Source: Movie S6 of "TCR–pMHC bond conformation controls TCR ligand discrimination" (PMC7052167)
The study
The authors use FRET, micropipette assays and calcium imaging on live primary mouse CD4+ T cells carrying the 5C.C7 T cell receptor (TCR), to ask how a TCR tells apart closely related peptides presented on MHC molecules (pMHC).

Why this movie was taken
It illustrates the two-dimensional micropipette adhesion assay used to measure TCR-pMHC binding at the cell surface. A T cell (right) is held by one pipette; a human red blood cell (RBC) coated with pMHC by biotin-streptavidin coupling (left) is held by another. A computer-controlled piezo drives repeated contact-and-retraction cycles with set contact time and area; in the full assay each pair is tested 50 times per contact time (0.25 to 5 s). Adhesion is judged from the RBC's shape as the cells separate. Transmitted white light, 100x objective, no fluorescent marker. Methods say T cells were pre-treated with anti-CD4 antibody. The peptide and contact time in this movie are not stated. Single view; printed clock 0 to about 70 s; scale bar 10 µm.

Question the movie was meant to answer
In each contact cycle, do the T cell and the pMHC-coated RBC adhere or not, and how is this seen when they are separated?

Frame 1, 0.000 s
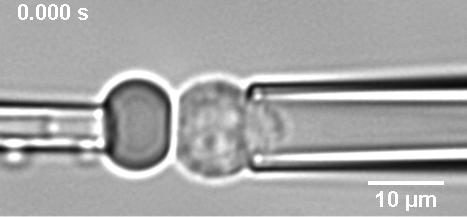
The system is a single T cell facing a surrogate antigen-presenting surface. Its TCRs can bind pMHC only where the two membranes come within molecular reach, so both partners are anchored and binding is two-dimensional. The red cell carries the pMHC and also acts as the force sensor: it has no nucleus, and its thin spectrin-supported membrane is soft enough for a very few bonds, even one, to pull it out visibly on retraction. If no bond survives until separation, its face should simply come away and recoil. Repeated cycles turn these yes-or-no outcomes into an adhesion frequency, from which 2D affinity and kinetics are derived. Anti-CD4 pre-treatment is presumably meant to remove the coreceptor's contribution, leaving TCR-pMHC binding.

Both cells are now held by suction. The T cell is granular, with organelles and a nucleus scattering light, and a short rounded tongue of it is drawn into its pipette. The smooth, haemoglobin-filled red cell is held taut by its narrower pipette. Their facing surfaces are flattened against each other, which suggests the pair is pressed together, though the bright diffraction line between them hides whether the membranes truly touch. The red cell shows no pulled-out tip, so this frame gives no evidence yet for or against a bond.

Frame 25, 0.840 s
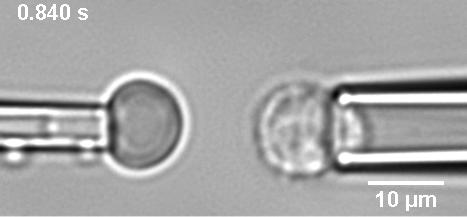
The pair probably adhered in this first cycle, and the bond or bonds gave way during retraction. The cells stay pressed together until at least 0.28 s. By 0.42 s the T cell is being drawn back, and the red cell's face has domed out from flat to about its resting length. This recovery supports the earlier reading that the flattening was compression.

The telling moment is 0.56 s. The T cell is already about 3.5 µm away, yet the red cell still has a small peak on the side that faced it, reaching about 0.8 µm beyond its later resting outline, and the cell is slightly narrowed crosswise. Simple release should leave a rounded face, so a TCR-pMHC bond probably pulled the membrane out. The peak could be recoiling after rupture or held by a membrane tether too thin to see. By 0.70 s it is smoothly round, so the elastic membrane has recovered and any link has let go.

The T cell also rounds up and its aspirated tongue shortens as compression ends. Its sharper granules probably reflect a focus shift, not activation.

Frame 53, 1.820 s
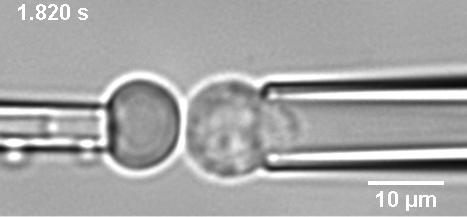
The pair rests unbound, then the second test begins. From 0.84 to 1.40 s, with about 10 µm between the cells, the red cell stays smoothly round and does not recoil further. This supports the reading that any bond from the first cycle has broken, because a link still under load should hold its face in a point.

Between 1.40 and 1.82 s the piezo carries the T cell about 9 µm, at roughly 25 µm/s, back to the red cell. The red cell keeps its round shape until they meet, when its near face flattens very slightly, suggesting that compression is just starting. The T cell's aspirated tongue also seems a little longer, as if pushed back into its pipette. TCRs and pMHC can now begin to bind across the contact, but bonding can be judged only at retraction.

The T cell's granules blur again as it returns, which fits a position-dependent focus shift rather than activation.

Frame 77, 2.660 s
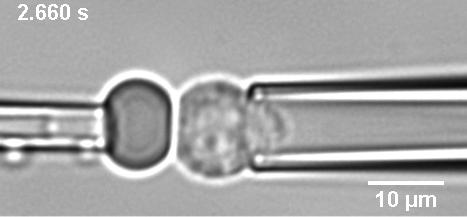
The second contact is now in its binding phase: the T cell is held against the red cell long enough for TCRs and pMHC to meet, bind and dissociate. By 1.96 s the piezo has driven the T cell's pipette about 1.8 µm further forward. The red cell absorbs most of this, its near face moving back by roughly 1 µm and flattening from a dome, while the T cell's front also flattens and its aspirated tongue is pushed slightly deeper.

From 1.96 to 2.66 s both outlines stay fixed. The contact therefore depends on the imposed position, with no visible T-cell spreading, and a constant area is what lets binding probability be compared across contact times. This hold of at least 0.7 s already exceeds the shortest 0.25 s setting.

Bonds are probably forming and breaking across this interface, but compression looks the same with or without them. Adhesion cannot be scored until retraction.

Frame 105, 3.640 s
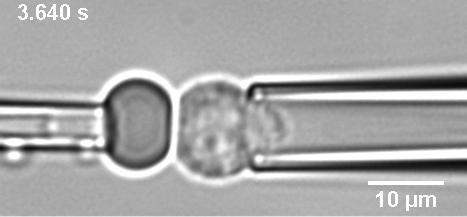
The T cell and red cell stay pressed together in the second binding phase, with no visible change from 2.66 to 3.64 s. The red cell's near face keeps the same flattening, and the T cell's front and aspirated tongue hold their positions. The compressed pair is therefore mechanically steady. The T cell shows no measurable creep into its pipette and no spreading or protrusion against the pMHC surface, so the apparent contact area remains set by the piezo.

The hold has now lasted at least 1.68 s, so this movie uses a contact time well above the short end of the 0.25 to 5 s range. In other micropipette work, adhesion probability rises with contact time to a plateau where bond formation balances dissociation, and one class II TCR-pMHC pair, called slower than other class II pairs, had an off-rate near 0.5 per second (PMC9671906), a bond lifetime of about 2 s. Bilayer imaging of a different TCR gave far longer binding for strong agonists, 9 to 24 s as observed (PMC9718779). Whether individual bonds turn over within this hold therefore depends on the unstated peptide. Any turnover is invisible here, and this cycle still cannot be scored.

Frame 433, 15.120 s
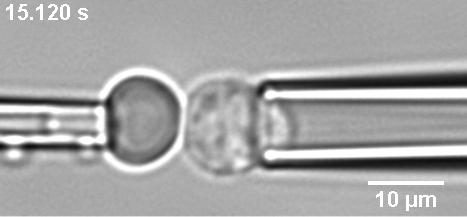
The pair has now given both outcomes the assay scores: adhesion, release without visible adhesion, and a stronger adhesion in three successive cycles of about 3.7 s. At 4.20 s the red cell's face is drawn to a sharp point about 1.4 µm beyond its resting outline, with the T cell 2 µm away, so TCR-pMHC bonds were probably bearing load; 0.14 s later it has nearly rounded. At 7.84 s, at a similar separation, the face is smooth, unnarrowed and at its resting length. Both withdrawals ran at about 25 µm/s, so neither fluid drag nor retraction alone explains the point at 4.20 s. A very brief bond in the third contact cannot be excluded.

The next retraction pulls hardest. At 11.62 and 11.76 s the red cell is drawn into a long tip about 3 µm beyond rest, and by 11.76 s the T cell is about 5 µm past the tip, so a membrane tether too thin to see probably still joined them. By 11.90 s the T cell is about 9 µm from a nearly round red cell: the link has failed and the spectrin-supported membrane has recoiled within about 0.14 s.

Another contact holds from about 13.0 to 15.0 s. At 15.12 s the red cell is doming out as the T cell withdraws but is still slightly shorter than at rest, so this cycle cannot be scored yet. Neither cell shows clear net creep, and the T cell shows no spreading.

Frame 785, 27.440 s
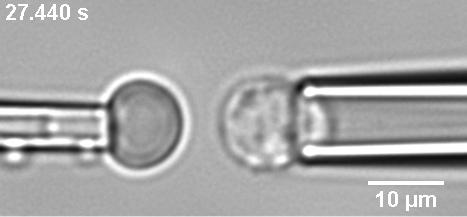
The pair adheres in three cycles running and then separates without visible adhesion, although the contacts look alike. At 15.26, 19.04 and 22.68 to 22.82 s the red cell is drawn into a tip roughly 2 to 3 µm beyond its resting outline while the T cell withdraws, and it is narrowed crosswise, so TCR-pMHC bonds probably carried load each time. At 22.82 s the T cell is about 5 µm beyond the tip, which suggests a membrane tether too thin to see. In all three cycles the red cell is nearly round in the first views after the pull (15.54, 19.18 and 22.96 s), so the links had failed and its spectrin-supported membrane had recoiled.

From 24.22 to 26.04 s the red cell's flattened face and the T cell's shape again hold steady, giving TCRs and pMHC about 1.8 s or more to bind and dissociate. This time the red cell at 26.32 s is a smooth dome at its resting length with the T cell already about 3 µm away, so the contact probably ended without a surviving bond. A bond that broke before that moment cannot be excluded.

At 27.44 s the T cell is approaching again, about 5 µm away, and the red cell remains unloaded. Its resting outline has not changed from cycle to cycle, so it remains a comparable force sensor. The T cell shows no spreading or polarization, although TCR signalling without shape change would be invisible here.

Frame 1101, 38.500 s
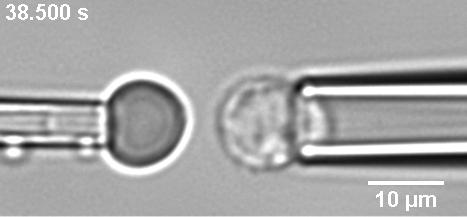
The pair adheres in all three retractions of this interval, and the third link outlasts the withdrawal. The first two are short-lived: the red cell is drawn about 1 µm beyond rest at 29.96 s and a little over 2 µm at 33.74 s, and both times it is almost round 0.14 s later. After another steady contact (35.28 to 37.10 s), the red cell's face is drawn into a tip about 2.4 µm beyond its resting outline at 37.52 s, with the T cell 4 to 5 µm away. From 37.66 to 38.22 s the gap is 7 to 8 µm, yet the tip remains, easing only from about 2.3 to 1.7 µm.

Free red-cell membrane recoiled within about 0.14 s in earlier cycles, so a force must still be holding it. TCR-pMHC bonds most likely pulled out a membrane tether too thin to see; such tubes can lengthen under little added force, and the slow easing fits their relaxation once pulling stops. Bond number and specificity cannot be read from shape.

As the T cell returns, the tip shortens step by step with the closing gap, to about 1.2 µm at 38.36 s and 0.5 µm at 38.50 s. A break would have let it snap back at once, so the tether is probably slackening with its bonds intact. The T cell still shows no spreading.

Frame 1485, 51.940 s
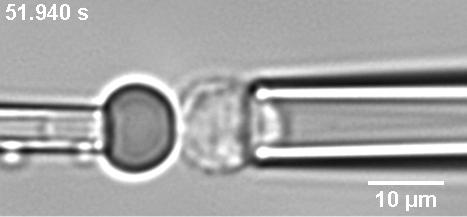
The T cell and red cell are held by a second long-lived link, then adhere more briefly twice. After the contact from 38.78 to about 40.8 s, the red cell is drawn out again: the tip reaches about 2 µm beyond rest at 41.30 s with the T cell 7 to 8 µm away, still stands about 1.7 µm out at 41.86 s, and shortens to about 0.5 µm by 42.14 s as the T cell returns. This repeats the behaviour near 38 s, so a membrane tether probably held through this rest too. The earlier tether was not seen to break, so the same link may have survived the intervening contact; a new one looks the same.

By 44.94 s the persistent link has gone. At 44.80 s the red cell was pulled about 1.4 µm beyond rest with the T cell 3 µm away, and 0.14 s later it is round. The next retraction stretches it about 2 µm by 48.58 s, with the T cell 5 µm away, and it is round by 48.72 s. The spectrin-supported membrane recovers without visible lasting deformation, and links from like contacts last for different times, as chance formation and survival of a few bonds would predict.

The next contact is steadily compressed from 50.12 to at least 51.52 s. By 51.94 s the T cell has withdrawn just under 1 µm and the red cell is doming out, but remains shorter than at rest, so this test cannot be scored. The T cell shows no spreading or clear net creep.

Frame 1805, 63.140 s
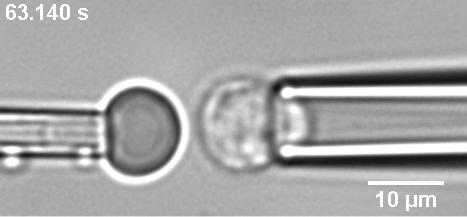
The pair adheres in three consecutive cycles and then releases without visible adhesion, under contacts that look matched. At 52.08 s the red cell is drawn to a point nearly 2 µm beyond its resting outline, with the T cell only just clear of it, and by 52.22 s it is almost round: this link failed early in the withdrawal. At 55.86 s the tip is again nearly 2 µm out with the T cell about 2.5 µm away, and at 59.50 s it is about 1.5 µm out with the T cell about 2 µm away. TCR-pMHC bonds most likely pulled on the membrane each time. The red cell is nearly round again by 56.00 and 59.64 s, so the bonds had failed and the spectrin-supported membrane had recoiled, well before the T cell was fully withdrawn and much sooner than the long-lived links near 38 and 41 s.

After another steady compression of about 1.8 s or more (60.90 to 62.72 s), the T cell is again a little over 2 µm away by 63.14 s, yet the red cell is smoothly domed at its resting length, with no tip or crosswise narrowing. This contact probably ended without adhesion, though a very brief bond cannot be excluded.

Contact time and compression look matched, so the difference fits chance survival of a few bonds. The T cell shows no spreading or clear net creep.

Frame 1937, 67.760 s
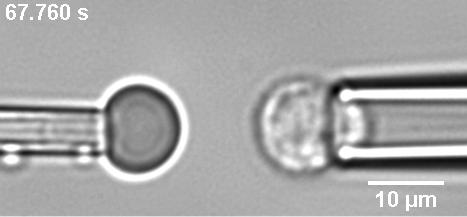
The pair adheres again in this cycle, so the movie shows an adhesion, a probable non-adhesion and another adhesion in succession. The clean release holds up: the red cell is still a smooth dome at 63.28 s with the T cell about 6 µm away, and by 63.84 s, at 9 to 10 µm, it is unchanged and round.

After a steady contact (64.68 to at least 66.22 s), the red cell at 66.92 s is drawn to a blunt point over 1 µm beyond its resting outline and narrowed crosswise, with the T cell about 3.5 µm away. One cycle earlier it was smoothly domed at both smaller and larger separations, so withdrawal alone does not explain the stretch. TCR-pMHC bonds probably carried the load, through a thin tether or until just before this moment.

By 67.06 s, as the T cell passes 8 µm, the red cell is already round, and it is unchanged across a gap of about 10 µm at 67.76 s. The link has therefore probably failed and the membrane recoiled. Contacts that look alike keep giving either outcome, which is why each pair needs many repeats before an adhesion frequency means much.

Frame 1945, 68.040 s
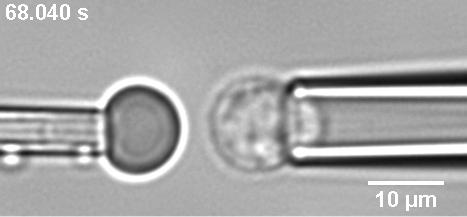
The pair is unbound and on its way to another binding test. The T cell is carried about 6 µm toward the red cell in 0.28 s, roughly 20 µm/s, by its pipette rather than by crawling. It sends out no protrusion, and its aspirated tongue keeps about the same length, as expected before compression begins.

The red cell stays smoothly round and its near face does not shift as the gap falls from about 10 to 4 µm. A loaded tether should have held that face in a point, so this supports the last note's reading that the link from the previous contact had failed. A slack tether too thin to see cannot be excluded.

TCR and pMHC together span only about 15 nm, so new bonds cannot form across this gap. The outcome of the coming contact is still open. The T cell's fading granule contrast again fits the position-dependent focus shift, not activation.

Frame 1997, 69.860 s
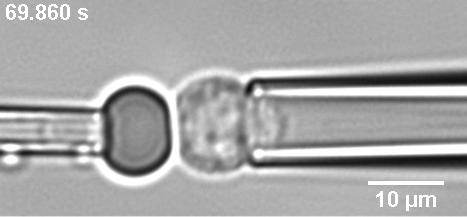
The T cell and red cell are pressed into another binding test, and the movie is about to end with its outcome undecided. By 68.32 s the T cell has met the red cell and pushed its near face back by a little over 1 µm, turning the dome flat. The T cell's own front flattens too, so both soft cells share the compression.

Both outlines then stay fixed to 69.86 s, giving TCRs and pMHC at least 1.5 s to bind and dissociate. Any bonds are hidden, because only a retraction loads them. The matching compression and the roughly 3.6 s cycle suggest the test conditions have stayed constant. After nearly 70 s of contacts, the T cell shows no spreading, although signalling without shape change would be invisible.

Across the movie, adhesion shows as a red-cell face drawn out beyond its resting outline while the T cell withdraws, and probable non-adhesion as a smooth, round release. The varied outcomes under similar contacts fit chance formation of few bonds.

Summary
TCRs on the T cell can bind pMHC on the red cell only while the membranes are pressed together. The red cell, with its soft spectrin-supported membrane, shows surviving bonds by stretching when the T cell is pulled away. The pair goes through 19 retractions in 70 s, one every 3.7 s, with contacts of about 2.1 to 2.2 s. During each hold both cells flatten and stay steady, giving bonds time to form and break unseen.

Followed every 0.14 s, 16 of the 19 retractions draw the red cell 0.8 to about 3 µm beyond its resting outline and narrow it crosswise, which is scored as adhesion. Three (7.84, 26.32 and 63.14 s) leave a smooth dome at resting length with the T cell 2 to 3 µm away. Most links fail before or near full withdrawal and the red cell recoils within about 0.14 s. Near 38 and 41 s the tip persists across the rest, probably held by a membrane tether. The red cell recovers its outline after every other cycle, and the T cell neither spreads nor clearly creeps. Such variation fits chance formation and survival of a few bonds.

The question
The movie answers this well for one pair. Adhesion is seen as the red cell's face drawn out while the T cell withdraws, clearest at 11.62 to 11.76, 22.82, 37.52 to 38.22 and 41.16 to 41.86 s, and weakest at 0.56 s. Non-adhesion is a smooth round dome at the same stage of withdrawal. The outcomes run adhere, adhere, release, four adhesions, release, nine adhesions, release, adhere. Because withdrawal is equally fast in every cycle, the three clean releases argue that the stretch is not made by retraction alone. A rounded cell after full withdrawal cannot be scored by itself, because a broken bond leaves the same shape. Bonds that broke between views would be missed, so 16 of 19 (84%) is a lower estimate for this pair, and it comes from fewer than the assay's 50 contacts. Other work controls specificity with irrelevant or absent pMHC (PMC7662510). Without such a control here, shape alone cannot prove that TCR-pMHC bonds caused each adhesion.

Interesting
First, the two persistent links come in consecutive cycles, and each tip shortens step by step as the T cell returns instead of snapping back. The first tether may therefore not have broken, so the second test may not be independent of it. That the tips persist is clear; that one link spans both cycles is a guess. A membrane dye, or a longer withdrawal to break every tether, would test it.

Second, adhesion is frequent. Using the relation in PMC9671906, 84% corresponds to nearly two bonds per contact on average, so many of these adhesions could rest on more than one bond, which may be why the tip length varies. In other work, pairs above 80% are retested with less pMHC (PMC7662510). Doing so here, over 50 contacts, would separate bond number from bond lifetime and show whether one outcome influences the next.

Third, the T cell showed no spreading or polarization after 19 contacts, most of them adhesive. Perhaps brief contacts with CD4 blocked do not reach that threshold, or suction restrains the cell. The absence is clear, the reason a guess. Calcium imaging during the cycles, with and without anti-CD4, would reveal signalling without shape change.

